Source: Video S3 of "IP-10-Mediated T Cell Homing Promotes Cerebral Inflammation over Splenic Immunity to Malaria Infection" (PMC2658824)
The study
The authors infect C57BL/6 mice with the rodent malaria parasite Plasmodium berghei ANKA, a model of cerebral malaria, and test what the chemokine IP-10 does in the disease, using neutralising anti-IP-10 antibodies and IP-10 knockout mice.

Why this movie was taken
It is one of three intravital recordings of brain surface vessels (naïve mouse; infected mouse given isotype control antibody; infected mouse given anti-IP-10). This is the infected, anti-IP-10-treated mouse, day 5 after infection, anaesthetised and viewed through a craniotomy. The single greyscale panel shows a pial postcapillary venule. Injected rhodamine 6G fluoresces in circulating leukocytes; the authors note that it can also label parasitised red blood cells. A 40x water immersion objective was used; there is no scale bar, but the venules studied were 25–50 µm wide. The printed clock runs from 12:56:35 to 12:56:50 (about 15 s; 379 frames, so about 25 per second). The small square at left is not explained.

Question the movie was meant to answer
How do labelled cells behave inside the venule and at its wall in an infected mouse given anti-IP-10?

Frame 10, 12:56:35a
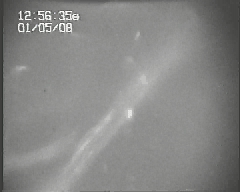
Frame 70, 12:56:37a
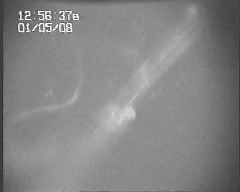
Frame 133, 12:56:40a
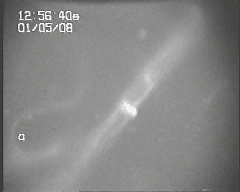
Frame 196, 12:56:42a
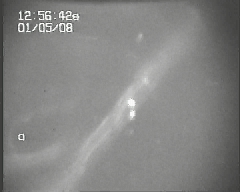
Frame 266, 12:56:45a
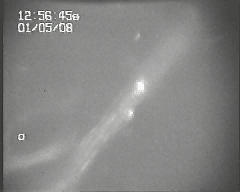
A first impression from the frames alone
One thin capillary seems to pass several labelled cells in 15 s, which fits parasitised red cells better than leukocytes. Seen: short bars, arcs or compact bodies lie along one narrow path at frames 10, 11, 76, 119, 184, 271, 292 and 314. Between frames 10 and 11 the body lengthens and shifts toward the venule, and at 271 its leading end is brightest, so some of these are transits. Established: leukocytes are far rarer than red cells in blood, so a single capillary should pass one only occasionally, whereas parasitised red cells can make up a percent or more of red cells. Inference: if most of these are separate transits, much of the passing label, perhaps also in the venule, could be infected red cells. That would weaken a leukocyte-only reading of the stream. Some appearances near one end of the path overlap in position and could be a single lodged cell coming in and out of focus.

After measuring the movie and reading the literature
Stained cells pass brain capillaries, infected or not
At least a dozen dye-stained bodies really do race through one thin brain capillary in 15 seconds, but an uninfected mouse shows a similar number for the amount of blood flowing by, so the count does not show that they are malaria-infected red cells.

The first reader was right about what is visible. A narrow curved capillary left of the venule carries labelled bodies toward the venule, one after another. Laid out along the vessel in time, the bars become sloping lines that all lean the same way. A front tracker finds 15 transits strictly and about 22 loosely, against 2-3 when run backwards and 0.4-1.1 on shuffled frames. A stricter whole-line test finds 12, or 9 at its highest setting. Tubes drawn beside the vessel are nearly empty. One stuck cell drifting through focus cannot do this. The apparent lengthening at frames 10-11 is motion blur of a fast body with camera lag (inference).

The inference to infected red cells needs two tests. The first, a parasite label with CD45 and CD41, cannot be run on one grey dye channel. The second, the uninfected control, can, and it does not support the reading. By one rule for all movies, two naive capillaries pass 4 and 2 labelled bodies in 11 s, and an isotype-treated capillary passes 3 to 8. Per second, the infected capillary does pass more, by 3.6-fold (interval 1.3-11), and this speaks against my reading. But blood in it also moves three to four times faster. Per length of column passing, infected over naive is 0.83 to 0.91, with intervals from 0.3 to 2.6. No excess is seen; one up to about 2.5-fold is not excluded, with one mouse per condition. The uninfected mouse also passes more labelled bodies than leukocyte rarity would predict, so rarity cannot by itself point to infected cells.

Rhodamine 6G is not leukocyte-specific. The source says it labels infected red cells, and others have stained isolated platelets with it. Track light varies 13-fold, and the brightest tracks overlap the lower range of the adherent venule cell. Several cell kinds are plausible; none is identified. With day-5 parasitaemia near 6%, some transits are probably infected cells, but that is expectation, not observation. Infected tracks include brighter ones than naive tracks, but naive adherent spots are dimmer as well, so gain or focus may explain it.

The source already states the caveat and tests sequestered parasites by luciferase imaging. Its rolling and adhesion counts are from venules, which these capillary transits do not test. Nacer et al. later filmed GFP parasites passing through brain capillaries directly. Verdict: real transits in one capillary, identity untested, no flow-corrected excess over the uninfected mouse, low interest.

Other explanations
1. Mostly infected red cells, about 18%. For: source says the dye labels them; day-5 parasitaemia about 6% read off Fig 1C; raw rate 3.6-fold above naive. Against: flow-corrected density 0.83-0.91 of naive; naive transits must have another source; no parasite marker. 2. Mostly leukocytes, about 10%. For: brightest tracks overlap the lower range of the adherent cell. Against: too frequent for the usual leukocyte:red-cell ratio (established knowledge), and many tracks are dim; but the naive capillaries break that ratio as well, so it is a weak argument. 3. One lodged body seen through focus changes, <2%: tracks move 7.5-21 px/frame and controls are low. 4. Imaging artefact, <2%: displaced tubes nearly empty. A two-class brightness split is unproven: 16 values spread broadly, no correlation with speed (rho -0.25, p 0.35).

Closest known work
Nearest: PMC3486917, Nacer et al. 2012 (opened, passages): GFP-labelled P. berghei-infected red cells seen directly passing through mouse brain capillaries; early stages without apparent slowing, late stages greatly slowed but not arrested. Same: infected brain capillary transits. Differs: specific parasite label, confocal. What is left as new here is only an unlabelled-identity count with a naive comparison. Source PMC2658824 (opened): same movie and the dye caveat, no capillary count. PMC3118350 (opened, passages): pial vessels with anti-CD45, anti-CD41 and GFP parasites; adherence, not capillary transits. PMC3074458 (opened, passages): method paper, similar labels. PMC4102563 (opened, passages): leukocytes in large pial venules. PMC1550823 (opened, passages): rhodamine 6G used ex vivo on isolated rat platelets and in vivo for leukocytes, so the dye can stain platelets; not proof it did here. PMC7858264 (searched inside, no match).

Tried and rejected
First matched-filter count: reverse 13-15 and shuffled 6-19 hits against 22-29 forward, discarded. Larger loop beside the venule: too fast and defocused to count. First naive B path missed the vessel, retraced. Naive branch near venule: reverse equals forward, not counted. My earlier eye estimate of a dozen isotype transits is replaced by 3-8. Absolute brightness between movies: gain unknown. Plain rate per second: 3.6-fold higher in infected, but confounded by speed. A check failed on a syntax error and was redone as a check.

